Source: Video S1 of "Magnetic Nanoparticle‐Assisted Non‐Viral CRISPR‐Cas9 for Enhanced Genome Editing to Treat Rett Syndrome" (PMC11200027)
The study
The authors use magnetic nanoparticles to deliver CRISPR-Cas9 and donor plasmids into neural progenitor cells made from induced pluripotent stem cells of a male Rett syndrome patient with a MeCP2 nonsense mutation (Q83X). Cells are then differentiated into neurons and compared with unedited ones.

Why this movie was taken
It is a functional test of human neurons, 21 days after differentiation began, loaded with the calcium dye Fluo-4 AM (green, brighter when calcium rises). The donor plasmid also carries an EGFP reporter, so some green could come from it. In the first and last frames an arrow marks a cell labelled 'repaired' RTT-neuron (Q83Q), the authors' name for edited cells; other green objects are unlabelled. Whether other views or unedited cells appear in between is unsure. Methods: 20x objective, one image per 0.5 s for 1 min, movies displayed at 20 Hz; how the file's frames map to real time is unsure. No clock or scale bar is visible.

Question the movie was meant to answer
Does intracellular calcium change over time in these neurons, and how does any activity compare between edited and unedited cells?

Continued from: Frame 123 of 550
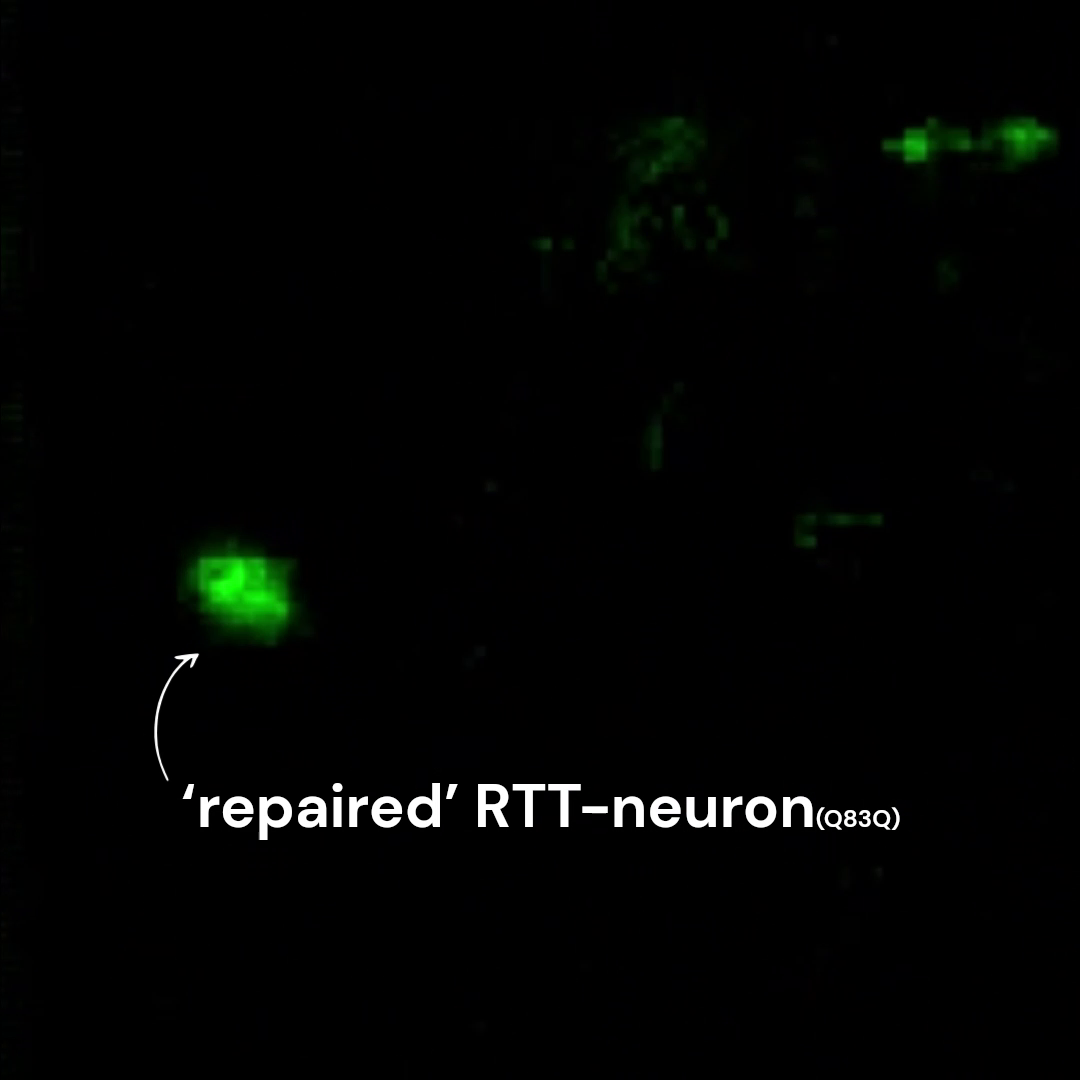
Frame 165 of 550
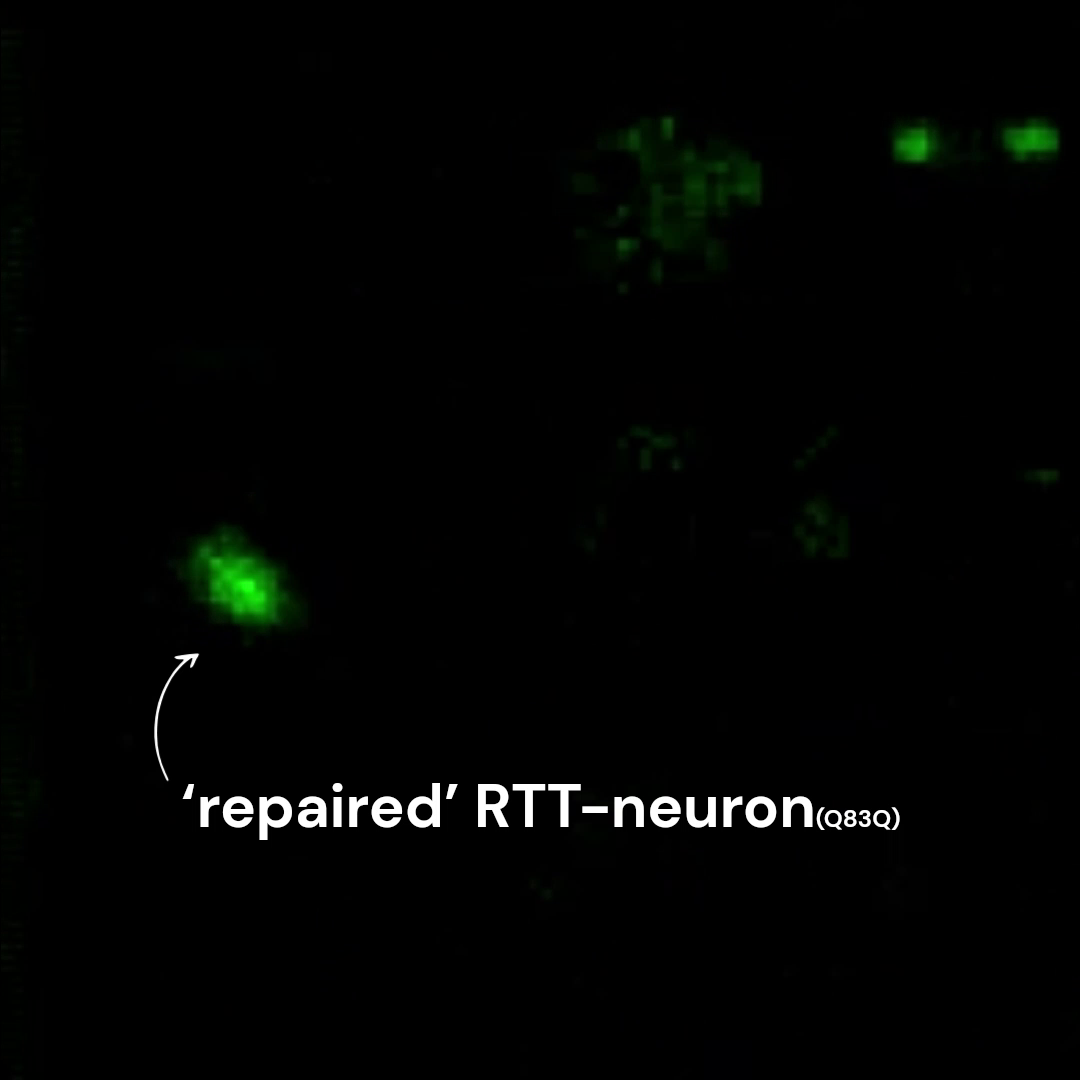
The 'repaired' neuron completes the rise of a second calcium transient and then clears about half of that load, repeating the fast-up, slow-down pattern of the first. Its soma peaks within about five frames of the onset, brighter than in the first event and with a large saturated core, then dims smoothly. The core shrinks and the margins fade as Fluo-4 signal falls, which need not mean that the cell itself shrinks. The persistence of the rise rules out flicker.

Influx or store release was probably brief, after which plasma-membrane pumps, sodium-calcium exchange and endoplasmic reticulum uptake gained the upper hand. The higher peak is mostly explained by stacking on calcium left from the first event. If the file spans the minute once, halving takes roughly 4 s. That is long for a single spike and fits a burst or a store release better, although mitochondria releasing stored calcium, or buffering by the dye, could also slow it.

The compact bodies stay roughly steady and the diffuse patch only flickers, so bleaching across the field cannot account for the fall and shared network activity remains unsupported.

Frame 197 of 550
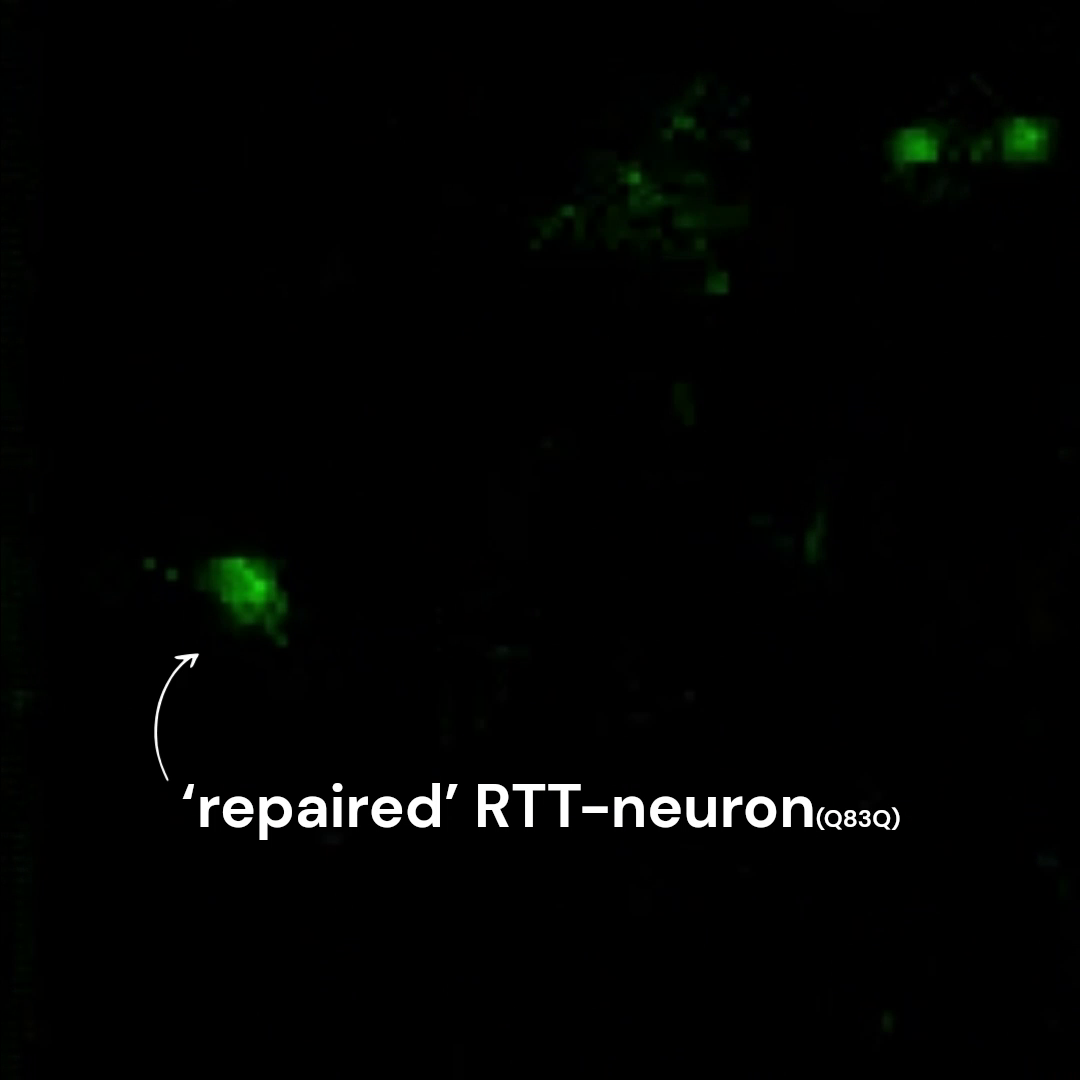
The 'repaired' neuron is still clearing its second calcium load, without a third rise. Its soma dims continuously through the interval, losing the near-saturated core, until only about a fifth of the load remains. The fall slows as it proceeds, because pumps and exchangers move less calcium as the excess shrinks.

If the file spans the minute once, recovery from this transient has now taken roughly 8 s. The decline is close to one smooth exponential with no bumps above the flicker, so further spikes topping up the calcium are not needed to explain it. Slow intrinsic clearance, strong buffering by Fluo-4 or calcium returning from mitochondria would each give such a tail. Bleaching could add slightly to the fall, but the earlier rebounds show that it does not explain the whole pattern.

The compact bodies only flicker, giving no evidence of coupled activity. The specks and short tail beside the soma are too transient to be read as calcium entering neurites or as process growth.

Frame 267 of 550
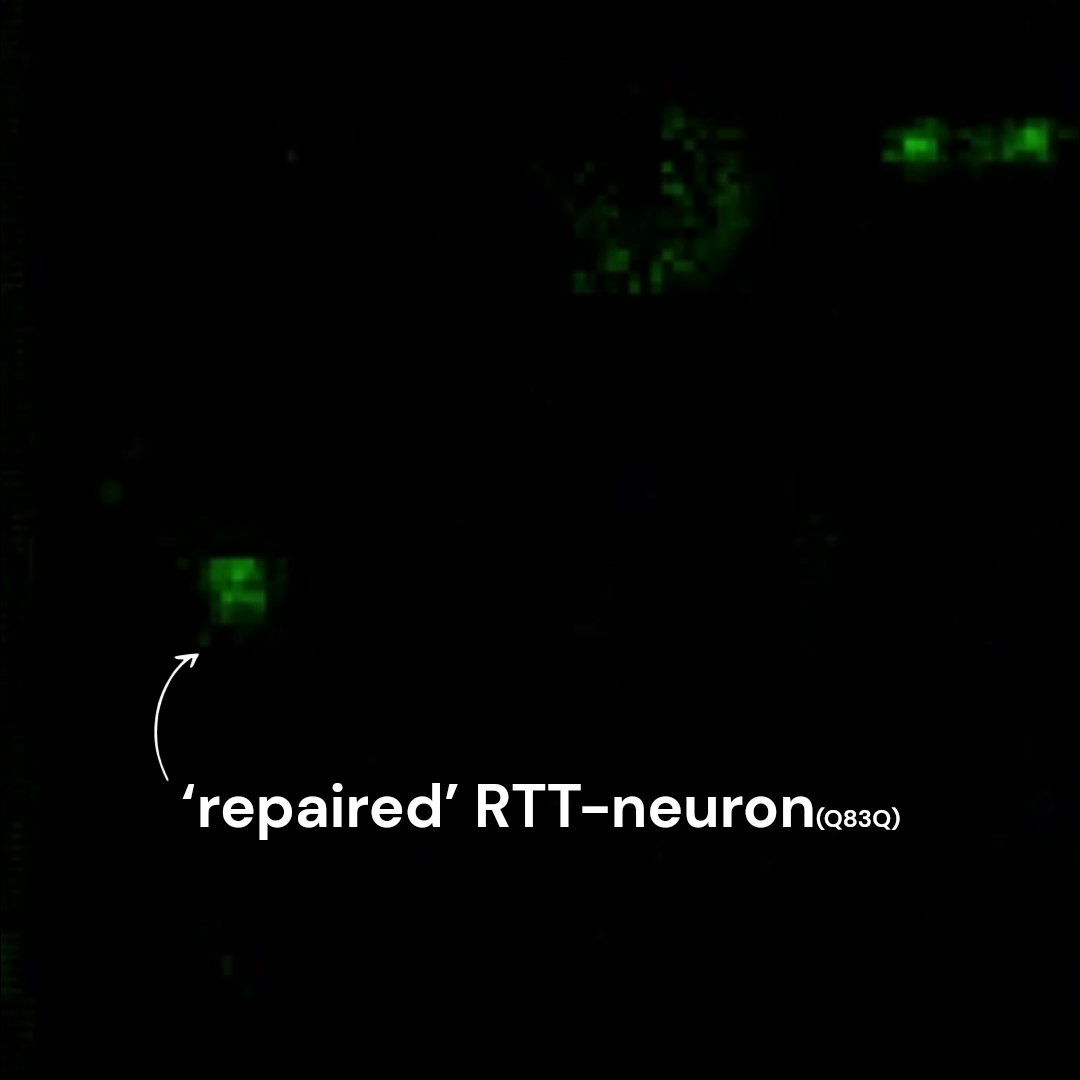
The 'repaired' neuron has probably finished clearing most of its second calcium load and entered a quiet period. Its soma weakens early in the interval, then fluctuates at a low to moderate level without regaining the near-saturated core. The small brightening partway through does not persist, so it is not a third transient.

Calcium entry or store release has probably fallen low enough for extrusion and endoplasmic reticulum uptake to bring calcium close to a resting balance. If the file spans the minute once, this lasts roughly 7 to 8 s, longer than the gap between the two rises, so the activity looks irregular rather than rhythmic. The remaining signal could be resting Fluo-4 fluorescence, EGFP or slightly raised calcium, and some bleaching may contribute to the low level.

The compact bodies stay bright while this soma dims, again favouring a cell-specific decline. The diffuse patch only changes outline, giving no sign of network activity.

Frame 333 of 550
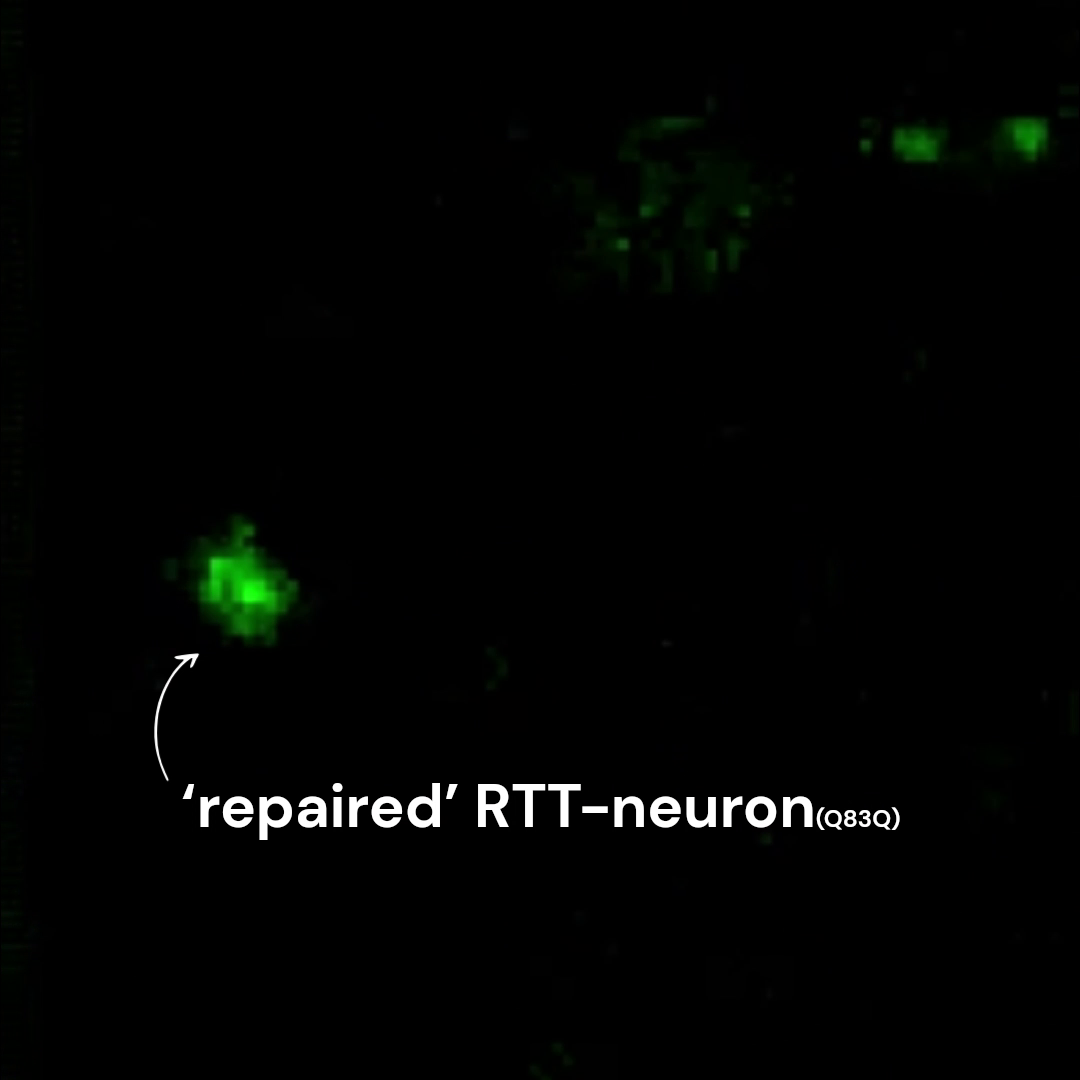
The 'repaired' neuron breaks its quiet period with what is probably a third calcium rise. Its soma stays low and fluctuating for nearly the whole interval, then brightens abruptly at the end, with a near-saturated core and a wider lit area, far beyond the preceding flicker. Renewed firing or depolarisation probably reopened voltage-gated channels, although store release remains possible. This load starts from a nearly resting level, unlike the second, which began before the first was cleared.

The strong response shows that the soma still holds plenty of working Fluo-4, so the dim period mainly reflected low calcium, and bleaching contributed less than the last note allowed. If the file spans the minute once, this rise comes about 23 s after the second, against about 6 s between the first two, which supports irregular, spontaneous-looking activity.

The compact bodies and diffuse patch do not rise with it, so the event looks cell-specific. The small extension from the soma is not resolved well enough to call a neurite.

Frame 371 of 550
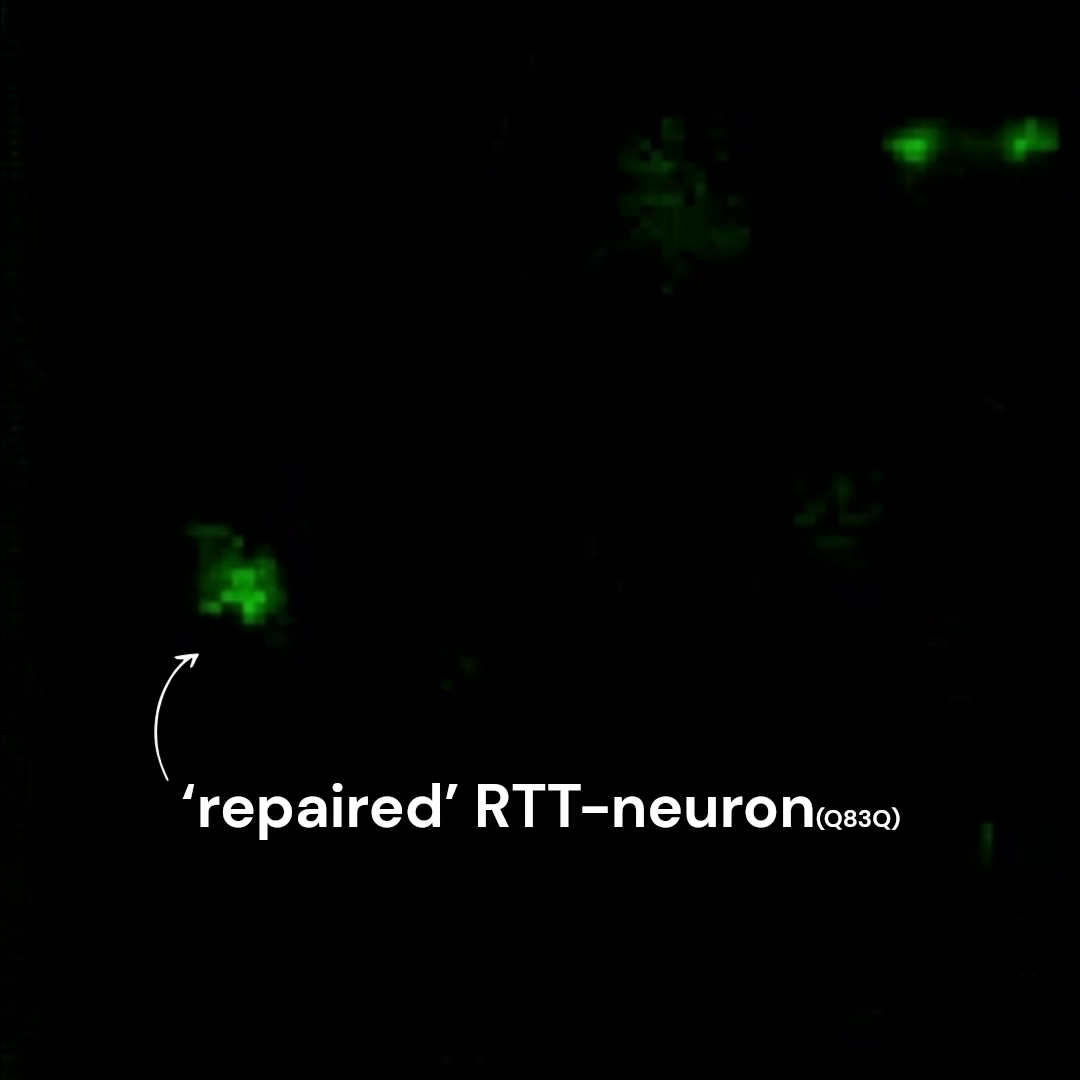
The 'repaired' neuron completes a third calcium transient and has already cleared about half of it, so the rise in the last note was not flicker. Its soma peaks within about five frames of the onset, with a near-saturated core, then dims smoothly to a moderate level, with calcium clearance overtaking entry or release.

If the file spans the minute once, halving takes close to 4 s, much as it did after the second rise. The same pumps, exchangers and dye buffering evidently set the pace in both, and the speed of the fall gives no reason to think that this input was shorter. The peak is lower than the second, but this rise started near rest while the second was stacked on calcium left from the first, and the step itself is at least as large. Saturation in the core and gradual fading of the dye prevent a finer comparison.

The compact bodies hold their level within flicker while this soma fades by much more, which argues against general bleaching as the cause, and neither they nor the faint patches show a matching transient. Recovery is not yet complete.

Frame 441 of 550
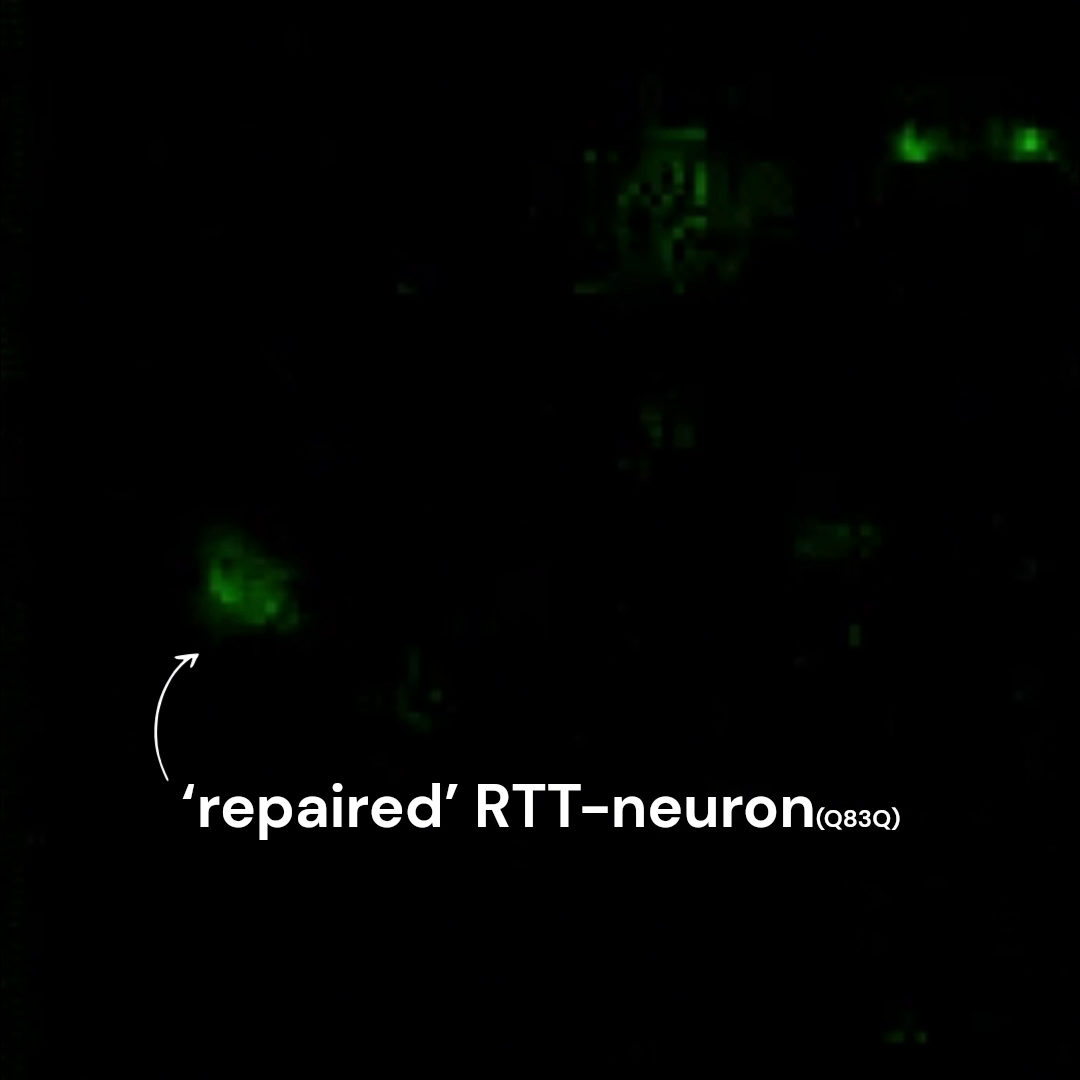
The 'repaired' neuron is finishing the clearance of its third calcium load and returning to a low, quiet level. Its soma keeps a fairly bright core early in the interval, loses it by about the middle, then settles at a dim level, with roughly a tenth of the load left and no fourth rise. The fall slows as pumps and exchangers face a shrinking calcium excess while cytosolic buffers, Fluo-4 and perhaps mitochondria give calcium back.

If the file spans the minute once, the third event takes roughly 12 s from its rise to this low level. Its decay follows the same course as the second event's, so clearance in this cell looks reproducible and does not obviously depend on whether the load began from rest.

The compact bodies flicker around a level that has slipped by about a third since the start of the movie, while the soma returns close to its own earlier low level. Slow bleaching or dye loss is therefore probably present, but it is far too gradual to explain this soma's decline. The diffuse patch changes only in texture and outline, giving no sign of coordinated activity.

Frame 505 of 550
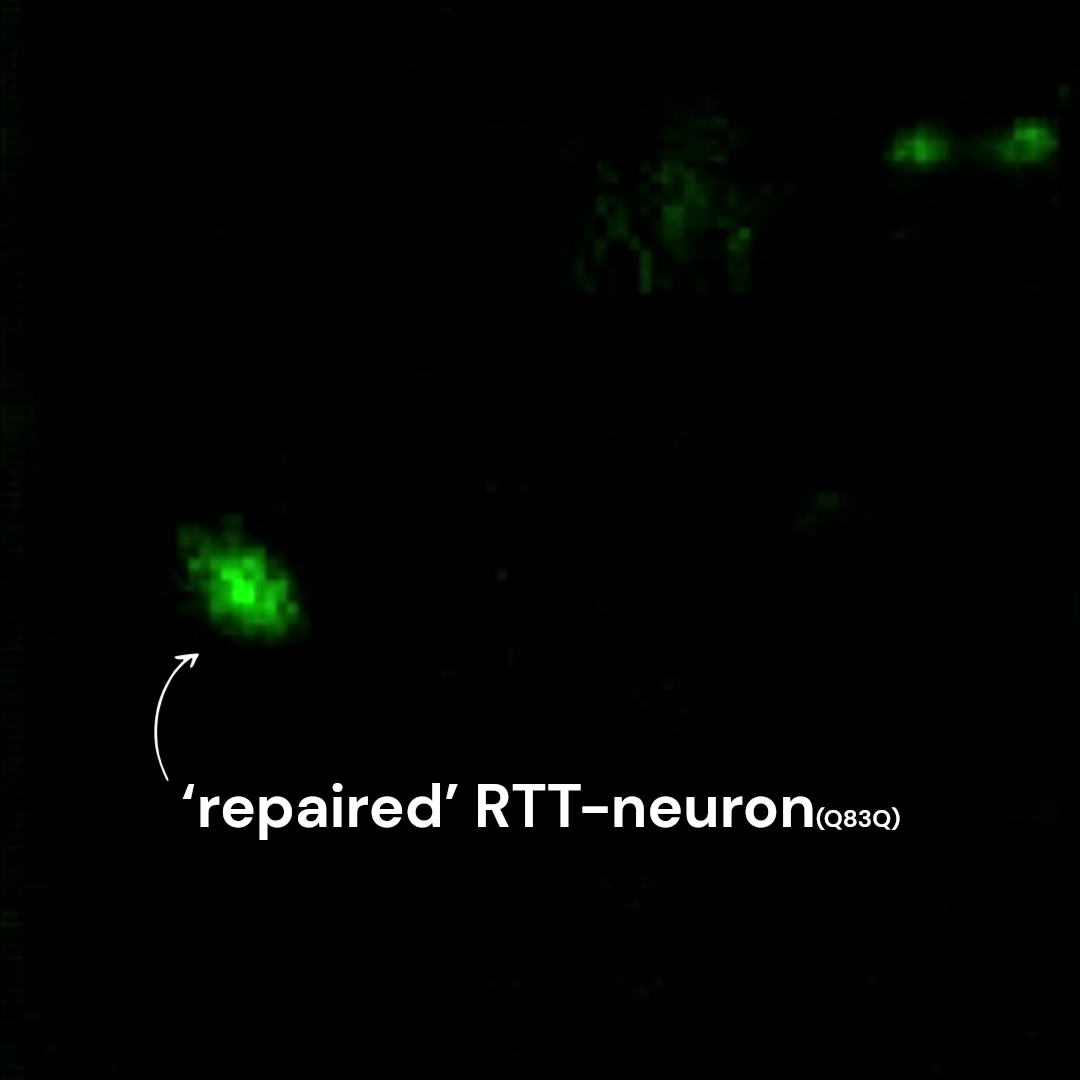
The 'repaired' neuron probably starts a fourth calcium rise after settling near its resting level. Its soma stays dim and fluctuating for nearly the whole interval, which confirms that the third load had been largely cleared. It then brightens abruptly at the end across most of the cell body, with a near-saturated core. Renewed depolarisation, from the cell's own excitability or from synaptic input, probably let calcium in through voltage-gated channels, though store release is not excluded. The rise far exceeds the preceding flicker, but it still has to persist to count as a full transient.

If the file spans the minute once, calcium climbs within about 1 s, roughly 18 to 19 s after the third rise. The gaps are now about 6, 23 and 19 s, so the timing still looks irregular, though four events are too few to rule out a slow rhythm. A strong late response also shows that Fluo-4 still works.

The compact bodies and diffuse patch show no matching rise, so synchronous network firing remains unsupported.

